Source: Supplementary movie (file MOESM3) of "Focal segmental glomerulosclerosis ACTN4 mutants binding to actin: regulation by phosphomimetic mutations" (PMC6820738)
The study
Alpha-actinin-4 (ACTN4) crosslinks actin filaments. Mutations in its actin-binding domain, such as K255E, cause an inherited kidney disease. The authors express wild-type or mutant ACTN4 in cultured cells, with or without changes that mimic phosphorylation at tyrosines 4 and 31 (Y4/31E), and compare actin binding, location in the cell and motility.

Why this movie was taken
It appears to belong to the live-cell tracking experiments. Cells were transiently transfected for 16 h with ACTN4 tagged with eGFP, then imaged by fluorescence microscopy at 37 °C every 10 min for 6 h; the 37 frames here fit that schedule. The single grey channel is most likely the eGFP signal, showing where the tagged ACTN4 is. The cell is probably a WM1158 human melanoma cell, but the cell type and which ACTN4 version is expressed are not certain. One panel; no clock or scale bar is visible.

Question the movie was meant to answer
How is the tagged ACTN4 distributed in the cell over time, and does the cell's shape or position change?

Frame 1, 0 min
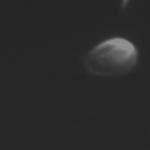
Alpha-actinin-4 works as an antiparallel dimer with an actin-binding domain at each end, so one molecule can tie two filaments together. In motile cells it is known to strengthen the branched network of the lamellipodium, the cortex and stress fibres. Its bonds must also let go, so that the network can flow and be rebuilt. K255E is known to bind actin too tightly, while mimicking phosphorylation at tyrosines 4 and 31 weakens binding. The experiment asks how such changes alter where ACTN4 sits and how the cell moves, though which version this cell carries is unknown.

At the start the cell, probably a melanoma cell, is already polarised. Tagged ACTN4 is concentrated in a broad, smooth crescent along one curved margin and fades across the body to a thin, faint rim on the opposite side. This fits a fan-shaped lamellipodium rich in crosslinked actin, and the crescent is probably the front; a thicker or retracting edge could look similar, since brightness also rises with cell thickness. The dim area behind the crescent may include the nucleus, which would exclude much of the ACTN4. No distinct stress fibres are resolved. Part of another expressing cell lies nearby. Only movement can confirm which side leads.

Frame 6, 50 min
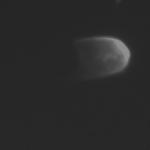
The cell is spreading on its dim side, while tagged ACTN4 gathers into a cap at the opposite end. Over the first 30 min or so the faint margin broadens into a wide sheet, flanked by two long, nearly straight sides. The ACTN4 crescent meanwhile narrows and swings round to the end facing away from this sheet. That end moves slightly inward, although the neighbouring cell shifts by a similar amount, so stage drift may contribute; drift cannot explain the lengthening or the redistribution.

This weakens my earlier reading: the crescent is probably the rear, not the front. Rear enrichment would fit a dense, contractile actin cortex that myosin pulls together and ACTN4 crosslinks, while the advancing lamella is thin and therefore dim. Cell thickness at the rear could exaggerate the contrast. The cell has reshaped more than it has travelled, so sustained advance of the sheet is still needed as confirmation.

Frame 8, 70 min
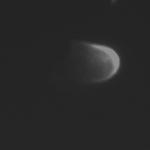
The cell is now pulling in its rear and, at the other end, pushing out a new, very thin sheet. The rear barely moves over the first 10 min, then shifts toward the front much faster over the next 10. The neighbour moves the same way but less than half as far, so much of this is probably real retraction. At 60 min a faint extension appears at one front corner, and by 70 min it reaches well past the old dim margin, by more than a quarter of the cell's starting length. It is only just above background, so it probably carries little cytoplasm and little crosslinked actin, as a flat lamella would.

ACTN4 brightens along the side of the rear where it had been weak, while the band pulls back from the far end of the opposite flank, leaving a continuous band around the back. This supports the rear reading: probably a contractile cortical arc, where myosin gathers filaments and ACTN4 holds them together as adhesions release. Thickening of the shortening rear would also raise the signal, and one channel cannot separate this from binding. Protrusion and retraction now point the same way, so the cell is beginning to travel.

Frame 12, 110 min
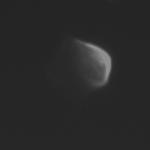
The cell now advances at one end while drawing in the other. The very thin sheet that appeared around 60–70 min broadens and reaches farther out, mostly by 90–100 min, and spreads obliquely toward one side of the cell. It holds little tagged ACTN4, as expected of a flat lamella with sparse crosslinked actin, though thinness alone would also make it dim.

The rear is drawn in unevenly, and its rounded cap becomes blunt. It barely moves for the first 10 min, shifts toward the front over the next 10, pauses, then makes its largest step between 100 and 110 min. Only a sliver of the neighbour remains to check drift in that step, but drift could not spread the sheet. Stop-and-go movement would fit myosin tension building until adhesions give way, although no adhesions are visible.

As the rear flattens, corners form where it meets the flanks and the cell widens across its back. A contractile bundle pulled straight between anchored corners could produce this. Tagged ACTN4 becomes more diffuse around 90–100 min, reaching inward in faint arcs, then sharpens along the rear and one flank by 110 min. Crosslinked actin may be loosening and regathering, but focus or thickness changes could look similar.

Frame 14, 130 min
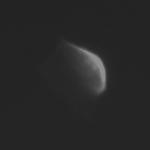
The cell is drawing in its rear obliquely and turning as it does so. The shoulder between the rear and the bright flank moves inward over both steps, while the opposite rear corner shifts sideways, mostly in the first 10 min. That weakens my idea of a bundle pulled straight between anchored corners: at least one corner slides, and by 130 min the back is again a smooth arc.

Tagged ACTN4 follows this turn. It fades from the short, dimmer flank but keeps a dense rear band, which now tapers into a longer, straighter edge along the other flank; most of that extension comes between 120 and 130 min. Crosslinked actin is probably being rebuilt as one asymmetric contractile arc, with the straight edge under tension, though cell thickness could add to the signal.

The thin sheet keeps advancing ahead of the retreating rear, and farther on the side beyond the sliding corner than straight ahead. Front and rear moving together makes real travel more likely, and the lopsided protrusion matches the turn. The neighbour is last seen at 120 min, so drift in the final step is unchecked, but drift would not push one side of the sheet farther than the other.

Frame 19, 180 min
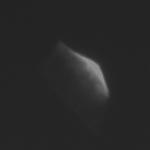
The cell is lengthening parallel to its ACTN4-rich edge. After 150 min the thin sheet grows mainly at one end, where it reaches past the rear corner as a faint tip, most visibly from 160 to 180 min. The part of the sheet directly opposite the ACTN4-rich edge gains little, and the corner that led until 130 min has stalled. Protrusion has therefore swung round to point along the cell, possibly because lamellar growth now persists at only one part of the front.

Little else changes until 150 min. Then the shoulder is drawn inward and the smooth rear arc becomes two nearly straight edges meeting at an angle, with the flank bowing slightly inward toward its far tip. The other rear corner extends and sharpens. Edges pulled by actomyosin between more firmly held points could produce this shape, but adhesions are not visible and the shoulder itself moves.

Tagged ACTN4 stays with the angular rear and spreads inward behind the shoulder, with a ragged inner boundary by 180 min. Crosslinked cortex may be piling up there, or the retracting cell thickening. The last two steps shift the whole cell, so drift may contribute, but not to its lengthening or reshaping.

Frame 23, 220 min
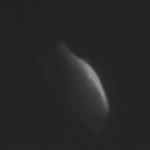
The cell is drawing in its ACTN4-rich back while the flank tip stays put, so the angled rear is pulled into a smooth arc. The shoulder hardly moves until 190 min, retreats abruptly by 200 min, then creeps. The flank tip barely shifts, and the edge beside it bows inward into a deeper notch. With that tip fixed, drift cannot explain the retraction; the tip is probably held by adhesions while actomyosin pulls the edge in.

Tagged ACTN4 leaves the flank near the tip, and the broad patch behind the shoulder compacts into a narrower band reaching along the other rear edge. The rear corner slides lengthwise, away from the shoulder, into the base of the faint tip that had extended past it. Crosslinked filaments are probably being gathered and realigned along the back, though a thinning shoulder would narrow the signal too.

That faint tip has nearly stopped advancing. Instead it fills in: its tagged ACTN4 signal roughly doubles and its outline becomes clearer, probably as the cell body moves into the sheet and thickens it. The side facing away from the back gains no ground, so the cell narrows instead of travelling sideways.

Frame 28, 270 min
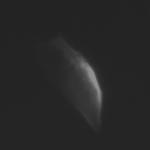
The cell's protrusion begins to switch ends. From about 260 min the faint sheet beside the fixed flank tip pushes outward, while the opposite tip, which had been extending until about 180 min, makes no lasting gain. That older tip continues to fill with tagged ACTN4 up to about 260 min, probably as cytoplasm enters and thickens it.

The back reshapes at the same time. By 230 min the old rear corner has merged into one smooth arc. By 240 min a new bend appears higher along the back, and the edge between it and the old tip is drawn inward and straightens. The bend then creeps slightly toward the shoulder. Actomyosin probably tightens this edge against a tip that still adheres.

Near the flank tip, the notch persists until 250 min. By 260 min its edge bulges outward, and by 270 min it is nearly straight and ragged, while the ACTN4 band ends abruptly at the shoulder. The contractile arc may have lost its hold there, letting the edge relax, or a thin protrusion may be forming as part of the same outward push; either reverses the inward bowing noted at 220 min. Defocus alone is unlikely, since the rest of the band stays sharp.

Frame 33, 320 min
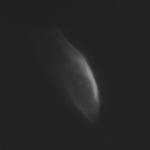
The cell is now drawing in the tip below its rear bend, while the sheet at the opposite end reaches farther out. The tip retreats gradually across the interval, so the adhesions I suggested at 270 min are probably slipping. Both ends shift the same way by similar amounts and the cell's length barely changes. The ACTN4-rich arc between them moves much less, so drift alone cannot explain this: the cell is probably starting to travel lengthwise, with the former protruding tip becoming its tail.

The rear bend stays sharp until about 290 min, then blunts as the back becomes one smooth arc. Tagged ACTN4 weakens along the edge between bend and tip, its band ending quite abruptly near the old bend by 320 min. Toward the other end, the ragged flank smooths by about 290–300 min and bows slightly inward again, so its relaxation was brief. Actomyosin tension is probably being redistributed along a narrower ACTN4-rich arc. Behind it, a dim oval, probably the nucleus, becomes easier to see, perhaps as the overlying ACTN4 thins.

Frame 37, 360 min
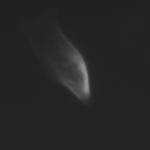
The cell now pulls its tip in behind while extending the opposite end, the clearest sign yet of real travel. The tip hardly moves until 330 min, then retreats in two larger steps, at 330–340 and 350–360 min. The inward-bowed flank near the other end stays almost fixed, so drift cannot explain this. Beyond it, a very faint sheet reaches farther out, by about half as much as the tip retreats, so the cell shortens as it moves. The stop-and-go retreat fits adhesions releasing in bursts under actomyosin tension, though neither is visible.

The retracting tip is the same end that protruded until about 180 min, so the cell has reversed along its long axis. The long ACTN4-rich edge, which I treated as the back, is now mainly a contractile side.

The ACTN4 arc broadens and now ends close to the shortened tip. By 360 min a second, straight ACTN4-lined edge has sharpened along the opposite margin, leaving a wedge-shaped rear around the dim, probably nuclear, oval. Cortex is probably gathering as the rear shrinks, though thickness or focus could contribute. ACTN4 stays mostly off the advancing sheet.

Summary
ACTN4 crosslinks actin filaments, so dense crosslinked cortex should hold much of the tagged protein. At 0 min the cell is rounded and already asymmetric, with ACTN4 in a crescent along one margin. By 50–70 min it has spread a dim sheet away from the crescent, and ACTN4 has gathered into a band round the opposite end, now the probable rear. From 60–70 min a much fainter sheet emerges beyond the first and advances until about 130 min while the rear draws in stepwise. From 150 to 180 min the sheet grows lengthwise, past one rear corner, and the rear becomes angular. By 220 min the back is a smooth arc and the new tip has stalled and is filling in. From about 260 min the opposite end protrudes instead. The far flank, bowed inward, relaxes briefly at 260–270 min, then tightens again. The old tip retracts gradually to 320 min and in larger steps after 330 min. By 360 min the cell is an elongated wedge with ACTN4 along its back and sides. Actomyosin contraction against slipping adhesions probably drives the retraction, but neither myosin nor adhesions were imaged.

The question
Largely answered for this cell. Tagged ACTN4 stays unevenly distributed throughout: densest along one curved margin, weaker in the body and scarcely detectable in the advancing sheets (0, 70, 180, 270 and 360 min). Shape clearly changes, from rounded to dome-like, angular and finally wedge-shaped. Position changes too: the cell's centre moves by about three-quarters of its starting length, and about nine-tenths of the first footprint is vacated, with most of the ACTN4-rich edge ending outside it. Stage drift may add to this, but by 120 min the cell had moved about twice as far as the neighbour in the direction they shared, and the sheets spread relative to the rear. Drift after 120 min has no outside reference; retraction of the tip beside a nearly fixed flank (330–360 min) is the best evidence for real movement then. One cell of unknown genotype cannot show how a mutation or Y4/31E affects binding or motility.

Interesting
1. The ACTN4-rich side persists for 6 h while the protruding end reverses: the tip that grows until about 180 min becomes the tail after 270 min. A long-lived contractile cortex could keep one side quiet and leave the two ends to compete for protrusion. I am fairly sure of the persistence and the reversal, but not that the signal is more than thickness. A ratio to a volume marker, FRAP and a myosin label would test this.

2. Retraction seems stepwise: the rear jumps at 60–70 and 100–110 min, and the later tip at 330–340 and 350–360 min. Adhesions may release in bursts. In mouse melanoma cells, slower adhesion disassembly at the rear accompanies impaired rear retraction (PMC13632457). Confidence is moderate, because 10 min sampling is coarse and drift is uncorrected. Faster imaging with paxillin, traction-force measurement and fixed fiducial beads would test this.

3. At 260–270 min the inward-bowed flank turns straight and ragged where the ACTN4 band ends at the shoulder, just as the sheet beside it begins to advance, then smooths by 290–300 min. Local loss of crosslinking may have released tension and helped the new front start, or the flank may simply have shared in that protrusion. The timing is clear; the cause is not. A membrane marker with F-actin, local laser ablation and mild myosin inhibition could separate these.

